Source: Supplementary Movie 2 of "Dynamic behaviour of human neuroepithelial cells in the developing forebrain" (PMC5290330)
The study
The authors film neuroepithelial and radial glial progenitor cells in first-trimester human forebrain slices (gestational weeks 8–10) and in stem cell-derived organoids, and compare how they behave around division.

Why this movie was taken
It follows two neuroepithelial cells in a cultured 250 µm telencephalic slice, with no treatment other than CMV-GFP adenovirus, which labels scattered cells green. Single panel; the paper's movies are maximum projections of confocal stacks (5–10 µm steps, 40× air objective). Added arrowheads: yellow, nucleus of a parent cell; blue, basal process (the fibre towards the outer, basal side); magenta and white, daughter cells. Imaged every 6 min for 65 h; about half the file's frames are repeats, so the spacing between distinct frames may be nearer 12 min. A clock is printed on the first frame. Scale bar 40 µm.

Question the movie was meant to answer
What happens to the cell body and the basal process of a neuroepithelial cell before, during and after division?

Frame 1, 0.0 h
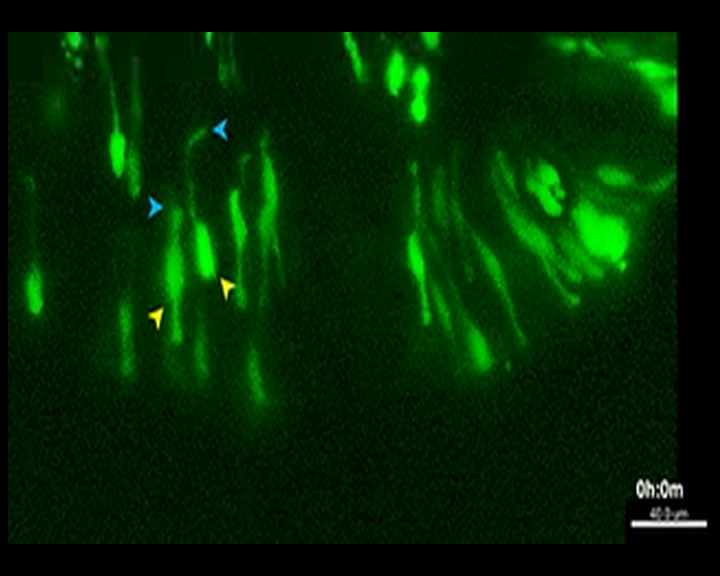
These are neuroepithelial cells of the early human forebrain, the founder progenitors of the cortex. Each is a thin cell polarised across the wall: an apical process anchored by junctions at the ventricle, a soma swollen by its nucleus, and a basal process reaching toward the outer surface. In other neuroepithelia, the nucleus replicates its DNA away from the ventricle, then travels apically to divide there, and the daughters' nuclei move back basally. Staggering nuclei this way packs many dividing cells into a narrow apical surface. The film asks what becomes of the soma and basal process through that cycle.

At the start, both marked parents look like interphase cells, with elongated rather than mitotically rounded somata. One has processes at both poles; the other extends a thin basal process of roughly 50 µm, bent at its tip, while its apical process is hard to see. Neighbouring somata sit at different depths, as expected of an unsynchronised population. Where the tissue curves, cells fan out and several taper to apical tips with small, probably endfoot, swellings. The dark zone beyond is probably ventricle. A lumpy cell and a large bright mass nearby may be stressed cells or overlapping ones. Sparse GFP leaves most neighbours invisible.

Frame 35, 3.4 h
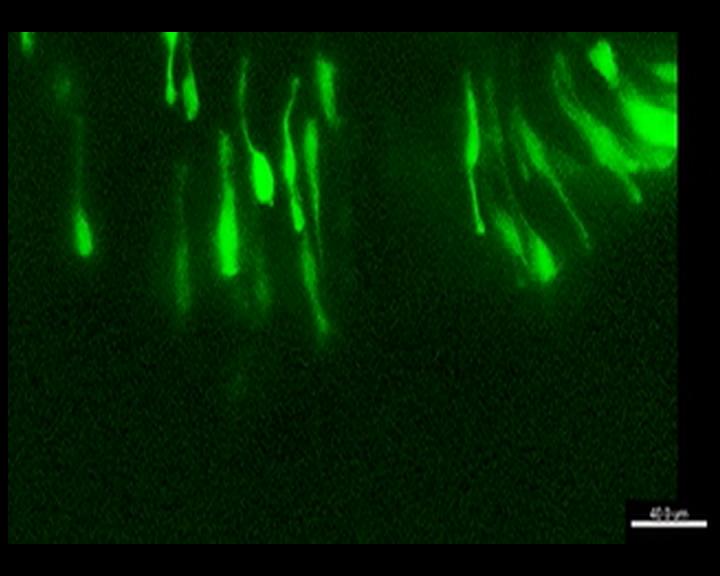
The left marked parent is carrying its soma, and presumably the nucleus filling it, toward the ventricle. The tissue shifts as a whole, so its own apical tip is the fairest reference. Against it, the soma closes roughly 20 µm over 3.4 h until little apical process remains, while the basal process persists. This fits the apical leg of interkinetic nuclear migration; in other neuroepithelia, that movement occurs in G2 and depends on dynein or actomyosin.

The other parent becomes only slightly plumper, keeping its thin basal process, with no visible division. At the start of the curved region, an unmarked cell moves back and forth instead. Its soma rises from about 38 to 58 µm above its swollen apical tip within 0.8 h, slips back about 10 µm by 2 h and has risen again by 3.2 h. In zebrafish retina, nuclei likewise wander largely at random except around mitosis (PMC2791877), so this cell is probably in interphase.

The lumpy cell smooths into a compact spindle by about 1.7 h, so my suggestion of stress is weaker; reversible blebbing or a changed shape fits too.

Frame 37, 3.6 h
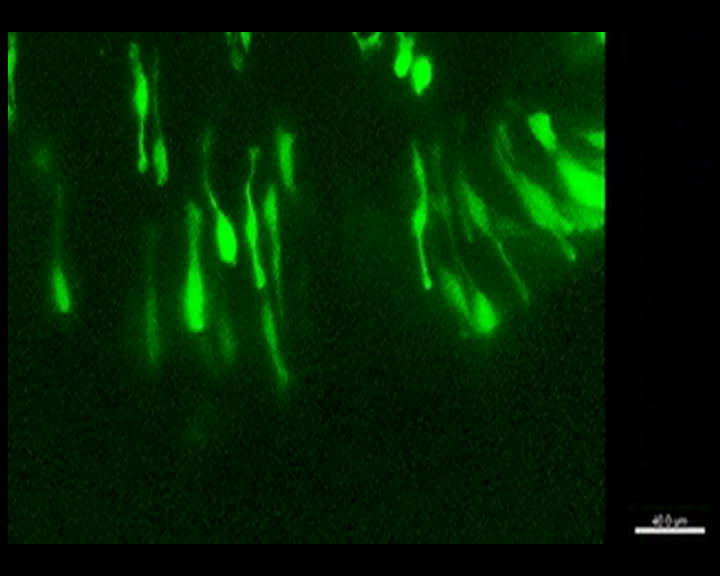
The neuroepithelial cells barely change over this roughly 12-minute step. Nearly all the apparent movement is a reframing: the scale bar and the spacing between cells shrink together by about 8%. Relative to one another, the somata keep their depths, with the apically placed ones still broad and close to their tips and their basal processes still visible. I see no clear mitotic rounding or division, as expected if nuclear migration takes hours.

In the cell at the start of the curved region, the soma swelling lies about 45 µm from the apical tip, roughly 10 µm nearer than at its last basal peak. That is within the swings it has already made, so it looks like continued wandering rather than the start of a G2 descent.

The wider view brings in tissue on the basal side. One spindle-shaped cell there ends in a swollen tip about 70–80 µm short of its neighbours' tips, perhaps because the apical surface lies at another depth. Two compact, touching somata also appear; they could be sisters or simply neighbours, since their origin was out of view.

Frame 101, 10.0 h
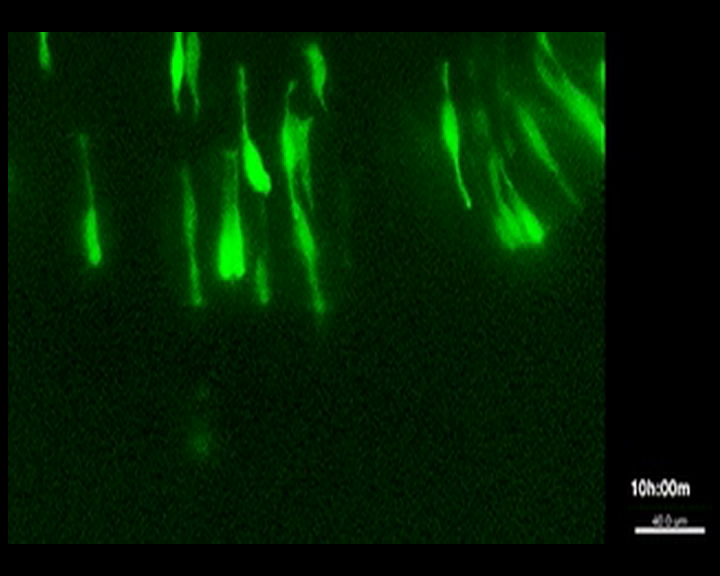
The left neuroepithelial parent has divided, supporting the earlier reading of its apical descent as G2 migration. Mitotic entry is abrupt: at 4.4 h the cell still spans about 70 µm, at 4.6 h only a basal stub remains, and by 4.8 h it is a sphere roughly 20 µm across near the ventricular surface, without a visible basal process. In mitosis, cortical actomyosin stiffens and rounds a cell; here the process is probably retracted too, though a fibre thinned below detection can't be excluded.

By 5.0 h two daughters sit side by side, and by 5.4 h each has a short, pointed basal extension. By 6.8 h these bring the pair back to about 70 µm, as before division; growth then largely stalls. Two strands and a notched apical end suggest that each daughter has its own process and apical contact, consistent with a symmetric, proliferative division. Their somata remain apical at 10 h.

The second parent becomes compact around 6.8 h, then elongates again, keeping its basal process without clear division. At the start of the curved region, the wandering soma swings by 15–20 µm several times, sinks to about 25 µm from its tip near 9 h and rises again without rounding, so apical approach alone does not mean imminent mitosis.

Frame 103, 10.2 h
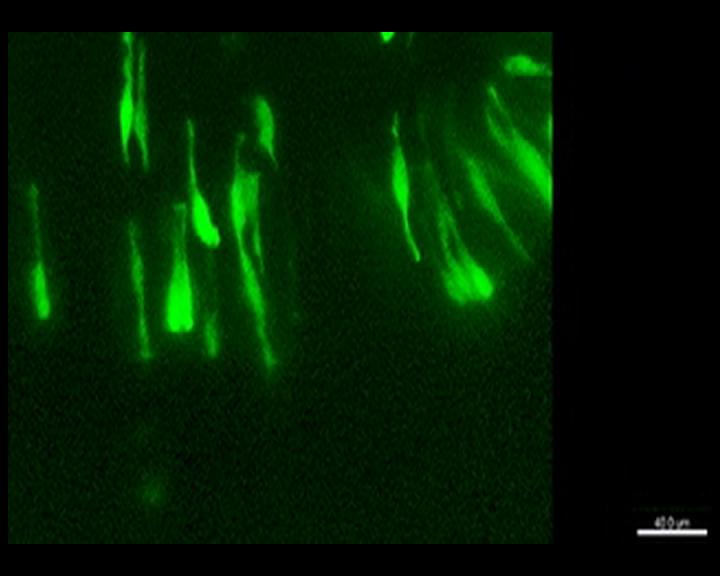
The neuroepithelial cells essentially hold still over this 12-minute step. The whole field moves together, so cells keep their spacing, lengths and depths.

The daughters' somata are still apical about 5 h after they first appeared side by side. The notch between their apical ends persists, the pair still spans about 70 µm, and their basal end stays slightly flared, so basal growth remains stalled. No return of the nuclei is visible yet. In other neuroepithelia, basal return in G1 is slower than apical descent and partly passive, with nuclei displaced by crowding neighbours, so a delay like this is plausible.

The shifted view reveals more of two adjacent spindle-shaped cells on the basal side. Their apical processes taper out roughly 100 µm short of the neighbours' apical tips. The processes may continue too thin or too deep to detect; detachment from the ventricle is possible but unproven.

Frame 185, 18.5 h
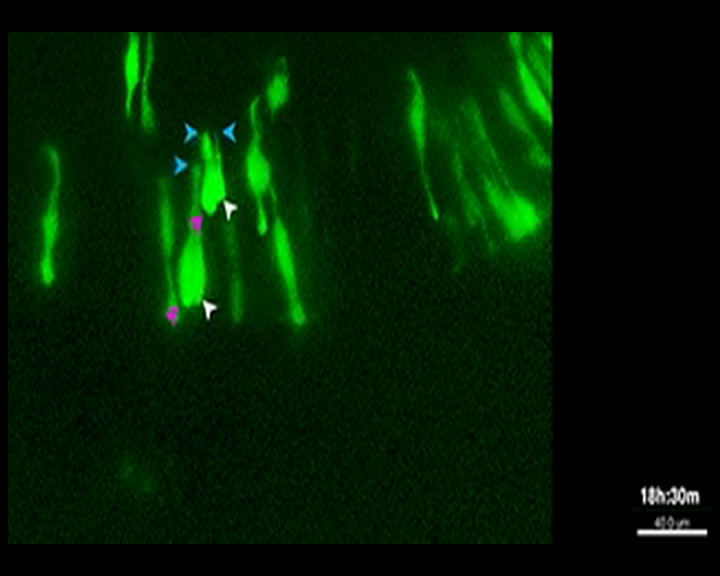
The second neuroepithelial parent now divides. Until 16.9 h its soma sits at its apical end and one basal process keeps it about 70 µm long. By 17.1 h it is a plump teardrop with a shrinking process, and by 17.3 h an ovoid of about 17 × 25 µm, with no signal above background where the process ran. Two obliquely set lobes, the daughters, appear by 17.5 h. One short basal process rises around 17.9 h and a second by 18.3 h. Retraction followed by regrowth from each daughter, as in the first division, fits best, though an undetectably thin fibre that splits and refills isn't excluded. In zebrafish retina, actin leaves the basal process during mitosis and returns after cytokinesis (PMC2791877).

These daughters lie roughly 50 µm basal to the first pair. That could mean division away from the ventricle, a locally different surface depth, or an undetected apical process.

The first pair remains mostly apical some 13 h after appearing, so basal return is very slow. By contrast, the leftmost cell's soma has moved nearly 20 µm basally from its apical tip, mostly by 14.3 h, fitting the basal leg of nuclear migration.

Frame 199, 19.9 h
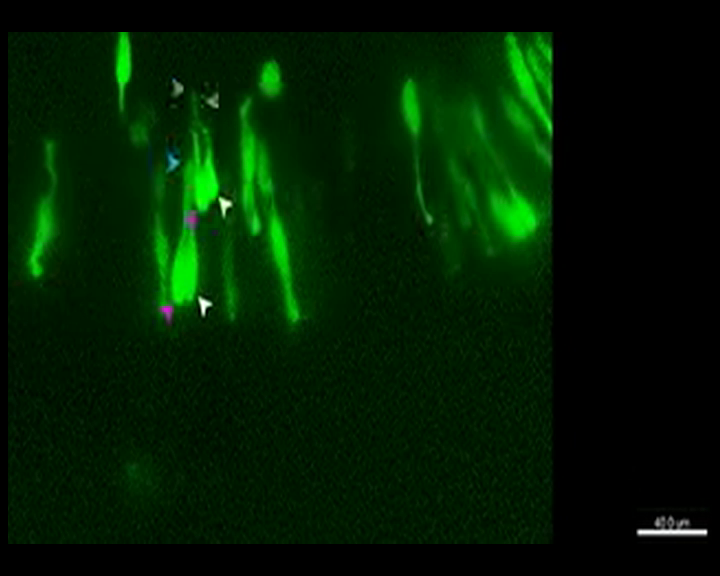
The second pair of daughters is rebuilding its basal processes quickly. With the apical end nearly fixed, the longest process extends the pair from about 45 to 65 µm by 19.2 h, close to the 70 µm before division, and then stalls. Two strands and a lobed apical end at 19.7 h now show that each daughter has its own basal process, though one carries a much fainter tip. This repeats the first pair's fast growth and stall. Regrowth, probably driven by actin and microtubules, would explain it, but cytoplasm refilling a persistent, undetectably thin fibre would look much the same.

The somata of both pairs stay at their apical ends, so basal processes recover well before nuclei return.

Just basal to the pair, a faint neighbour changes from a slender process to an isolated, compact body around 19.2 h, then dims. Retraction, damage or a change in depth are all possible. The cell beside the pair resolves into two parallel profiles, either sisters or previously overlapping cells.

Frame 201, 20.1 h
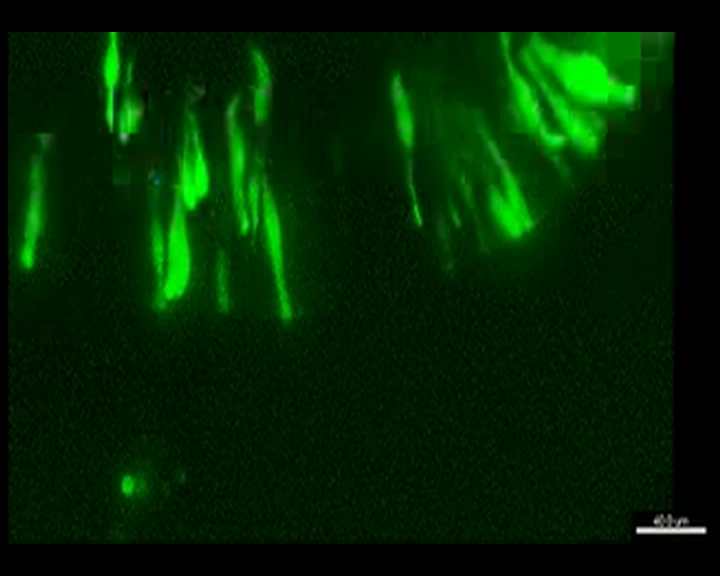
The abrupt change across the tissue probably isn't 12 minutes of cell behaviour. Many cells, and even a speck in the ventricle, look different as the view shifts, so a focus change or recording gap is likely and rates can't be read here.

The first pair of daughters is slightly slimmer but still apical, so basal return remains undetected. The second pair keeps two basal strands and a nearly unchanged apical end, supporting one process per daughter.

In the curved region, the broad apical mass, roughly 25 µm across, now shows two parallel lobes with a basal cleft, one continuing into a basal process. They could be sisters after an unseen division, or overlapping cells now resolved. A compact cell basal to the parallel profiles now appears as a spindle of roughly 40 µm. The faint body basal to the second pair is probably the cell now brighter, with a process, which weakens the damage reading. Beyond the bend, the wider view adds crowded, fanned-out progenitors.

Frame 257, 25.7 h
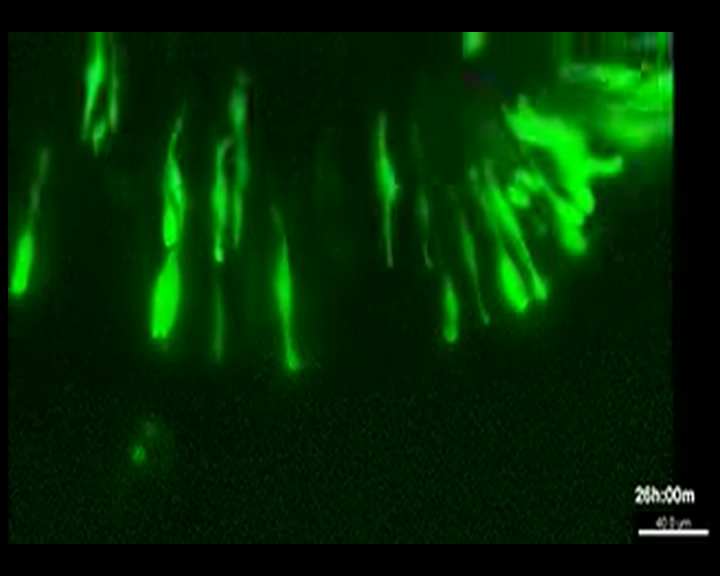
The two pairs of daughters are beginning to diverge. About 20 h after division, the first pair's somata still fill its apical end, so nuclear return remains undetected; its basal processes now end at or pass behind the second pair. The second pair becomes slimmer over the last few hours. Two profiles appear to twist around each other, with somata staggered in depth, which probably marks the start of basal displacement in at least one daughter.

The leftmost cell reverses. Its soma moves roughly 10 µm back to its apical tip, leaving a thin basal process, as expected of G2 descent, but it hasn't rounded.

In the curved region, the two-lobed mass resolves into two cells: one with an apical soma, the other with a basal soma and a long apical process. Overlapping neighbours now seem at least as likely as sisters.

Farther around the bend, a progenitor probably divides. At 24.1 h its teardrop soma still carries a long basal process; by 24.5 h the process is almost gone, by 24.7 h the soma is compact, and by 24.9 h two bodies of about 12 µm lie side by side. Fragmentation is possible, but the loss of the process just before repeats both marked divisions. Beside it, a soma about 19 µm wide is round at 23.8 h and two-lobed by 24.1 h, perhaps also in mitosis, though crowding hides the outcome.

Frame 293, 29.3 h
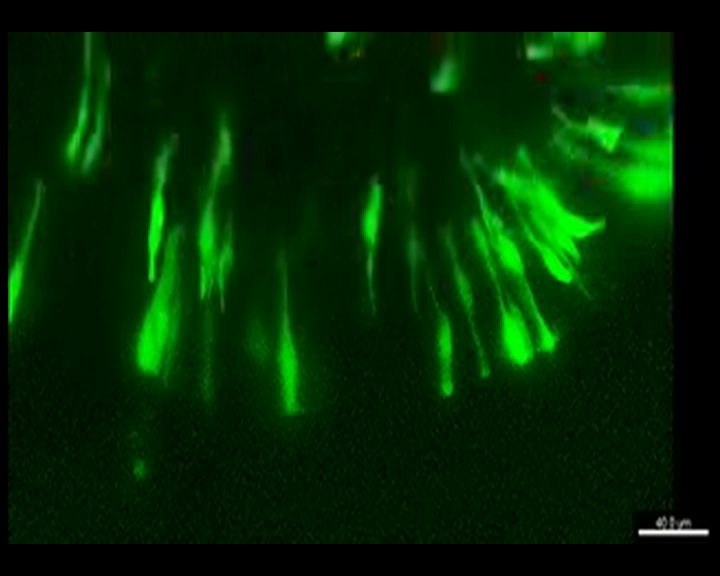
One daughter of the second pair is now moving basally, about 12 h after division. Its soma stands out as a spindle roughly 35 µm above its apical tip, on a slim apical process. Its sister is harder to place. A dimmer, slender profile appears beside the first pair around 27–28 h, and could be that sister passing alongside or one of the first pair separating from the other. One bright soma of the first pair certainly remains apical.

The unmarked progenitor just before the bend does the reverse: its soma descends steadily by about 20 µm toward a fixed, swollen apical foot, as in G2 migration, without rounding yet. These opposite movements in nearby cells argue against tissue drift.

Around the bend, the two small bodies become tapered somata with thin, diverging basal strands by 27.5 h. Basal processes growing from both bodies support division over fragmentation. The crowded mass beside them slims into parallel cells, but shows no clear outcome for the rounded soma.

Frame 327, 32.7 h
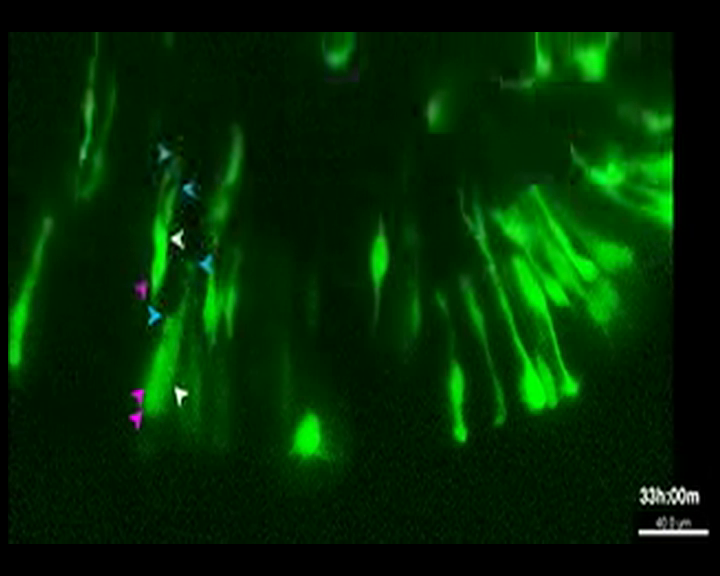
A daughter of the first pair enters mitosis about 26 h after that pair appeared, so this neuroepithelial lineage keeps cycling. By 32 h on the clock its soma is round, about 17 µm wide, beside the thin basal fibre marked as its sister's. By 33 h the authors mark two new daughters, which overlap too closely for me to separate, and a slim basal extension restores a span of about 60 µm. Rounding then fast basal growth repeats the parent's division. No clear basal nuclear excursion preceded it, although overlap could have hidden a shallow one.

The dim profile beside this pair is marked as the first pair's other daughter, so it probably isn't from the second pair.

The progenitor before the bend completes its descent: within the last half hour its spindle shortens into a plump soma about 18 µm wide and its basal process fades, as expected on entering mitosis after G2 migration. Around the bend, a dim soma also rounds, possibly for mitosis, while a neighbour's soma moves about 10 µm basally from its apical foot.

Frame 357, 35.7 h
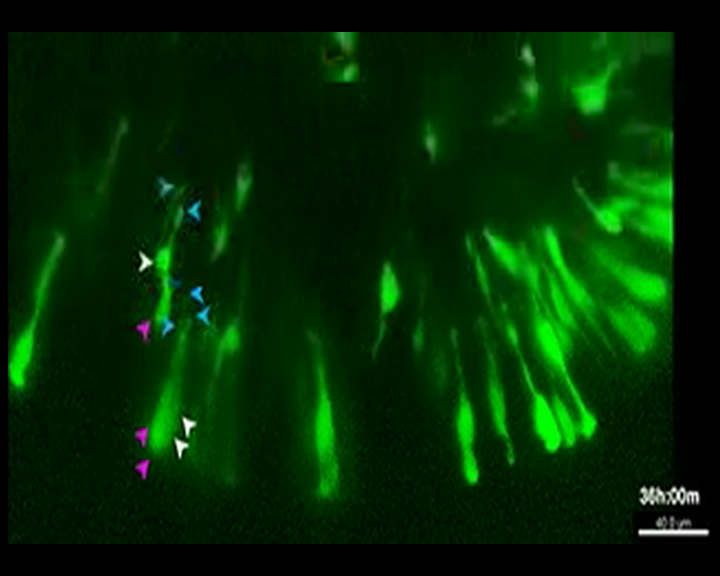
Both lines from the first parent have now divided. The sister's basal-process marker drops next to its soma by 34 h on the clock, two daughters are marked about half an hour later, and their marked basal tips then climb to roughly 70 µm from the somata by 36 h. The bodies overlap too closely for me to see the split itself, but divisions within about 2.5 h of each other suggest closely matched cycles and two daughters that both stay proliferative.

The progenitor before the bend leaves its rounded state within half an hour and reaches 90–95 µm by about 34.5 h, then stalls. Its forked apical end suggests two daughters, supporting mitosis. At least one soma already sits about 35 µm basally, much sooner than in the first pair, so basal return varies widely.

The second pair's somata are now clearly staggered. Around the bend, a slender cell's soma descends about 20 µm toward its foot, perhaps in G2; the dim rounded soma elongates without resolvable daughters.

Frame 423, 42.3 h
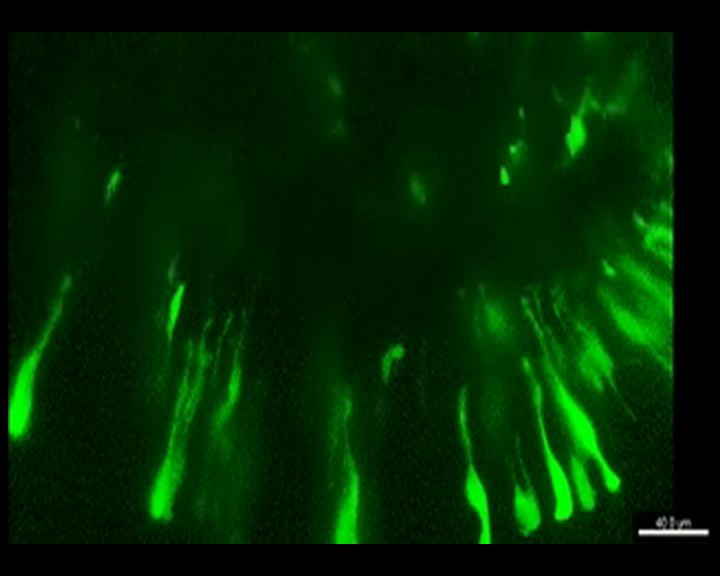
Two more progenitors appear to divide, each losing and then regaining its basal process. The leftmost cell, which brought its soma to its apical tip around 25 h, keeps a long basal process until 38.7 h, is about 50 µm long at 38.9 h, and by 39.1 h is a compact body about 26 µm tall without a visible process. A basal point returns by 39.5 h and the cell spans roughly 90 µm again by 40.9 h. Daughters aren't resolved, so mitosis is inferred from this now-familiar sequence.

Around the bend, the slender cell completes its apical descent. It loses its basal process at 40.5 h, is rounded by 40.7–40.9 h and two-lobed by 41.1 h; fine basal strands appear by 41.3 h and are distinct at 42.3 h, supporting the G2 reading and a division into two. Beside it, another soma descends 10–15 µm toward its foot, probably in G2.

The first lineage's somata stay apical while several thin, parallel basal strands reach about 100 µm. Only one clear spindle remains of the second pair; its sister may have left focus. An isolated basal spindle loses its apical process and shrinks to a curved remnant, suggesting degeneration, though a depth change is possible.

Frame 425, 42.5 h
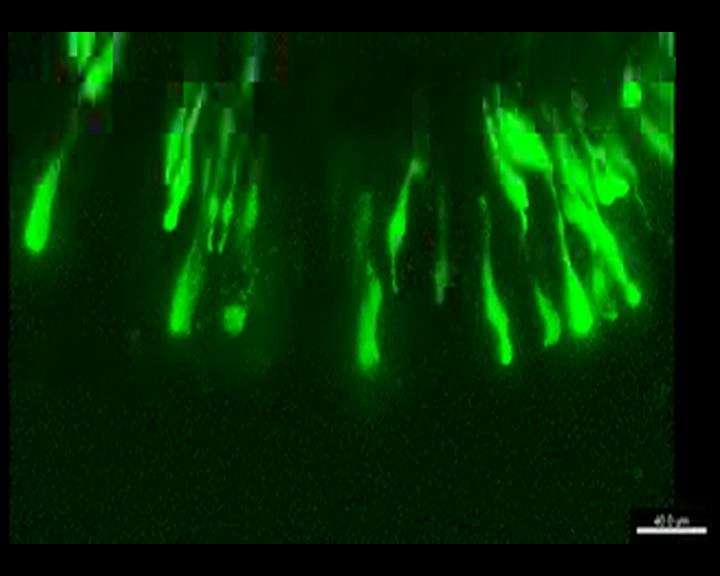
Most of this abrupt change is probably sampling depth rather than neuroepithelial behaviour. As at 20.1 h, cells appear and brighten all at once, so a focus change or recording gap is likely and rates can't be read. The main progenitors keep their relative positions and apical ends, which now form a fairly continuous line against an unlabelled zone, supporting the ventricle reading.

The curved basal remnant lines up with the basal end of a spindle that has processes at both poles, so depth change now looks likelier than the degeneration I suggested. Around the bend, a blurred soma resolves into a broad bright one, and the cell that had descended toward its foot is a plump teardrop, compatible with late G2, although brightness may exaggerate its width.

Beside the first lineage, a compact body about 13 µm wide appears near the ventricular surface, with faint speckles basal to it. It could be mitotic, dying or simply newly in focus.

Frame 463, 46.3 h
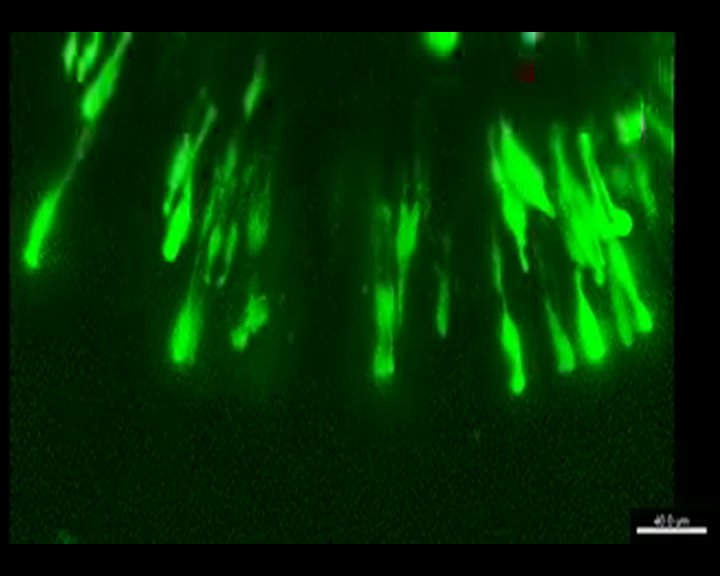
Two neighbouring progenitors round up in quick succession, probably for mitosis. The bipolar spindle loses its basal process by 42.9 h; its soma drops about 30 µm to its own apical tip and is an ovoid without visible processes by 43.1 h. A new basal point shows by 43.7 h, the soma is already well basal of that tip by 44.5 h, and the basal end later forks. Two daughters are likely but unresolved, and this regrowth rules out the degeneration I once suggested. The dimmer cell beside it rounds around 44.5–44.7 h, then elongates. Both round at their own apical ends, 40–55 µm short of other tips, so a locally different ventricular surface depth looks likelier than division away from it.

Around the bend, the two-lobed body shows two fine basal strands, supporting a process per daughter. The plump teardrop hasn't divided, so late G2 remains unproven.

The compact body beside the first lineage becomes ragged and branched without forming a bipolar cell, which weakens the mitosis reading; degeneration or another cell type is possible.

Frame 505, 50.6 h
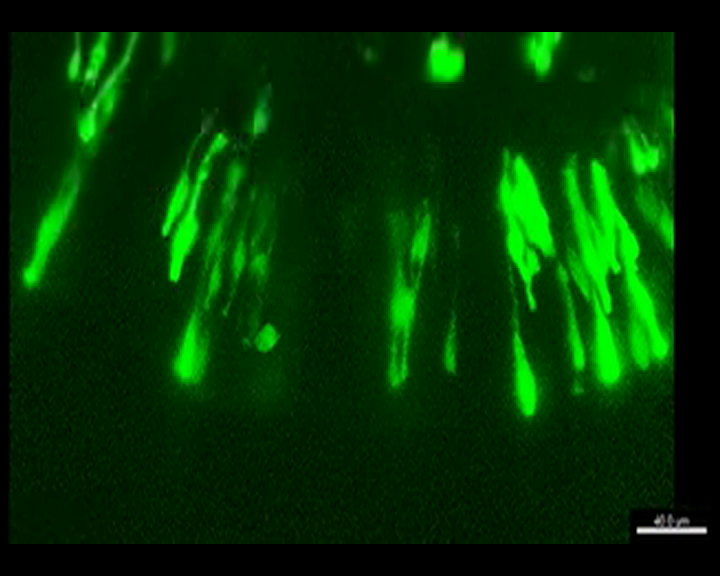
Several progenitors are on opposite legs of nuclear migration. Just before the bend, the presumed sisters move their somata basally, mostly by about 48 h, leaving two parallel, thin apical processes that still reach the surface. This supports two daughters, each keeping apical contact. The leftmost cell's soma also moves 10–15 µm basally.

Around the bend, neighbours do the opposite: one soma sinks about 10 µm onto its foot while its basal process thins, as in G2, while a slender cell beside it sends its soma about 20 µm basally. Their proximity argues against drift. The plump teardrop still hasn't rounded, so imminent mitosis looks less likely, and the first lineage's somata remain apical.

Where the bipolar spindle rounded, two somata with separate basal processes now resolve. They could be its daughters, but one ends about 25 µm short apically, so its attachment is uncertain.

The ragged body beside the first lineage compacts and shows fine, changing projections, perhaps a microglia-like cell, though degeneration remains possible.

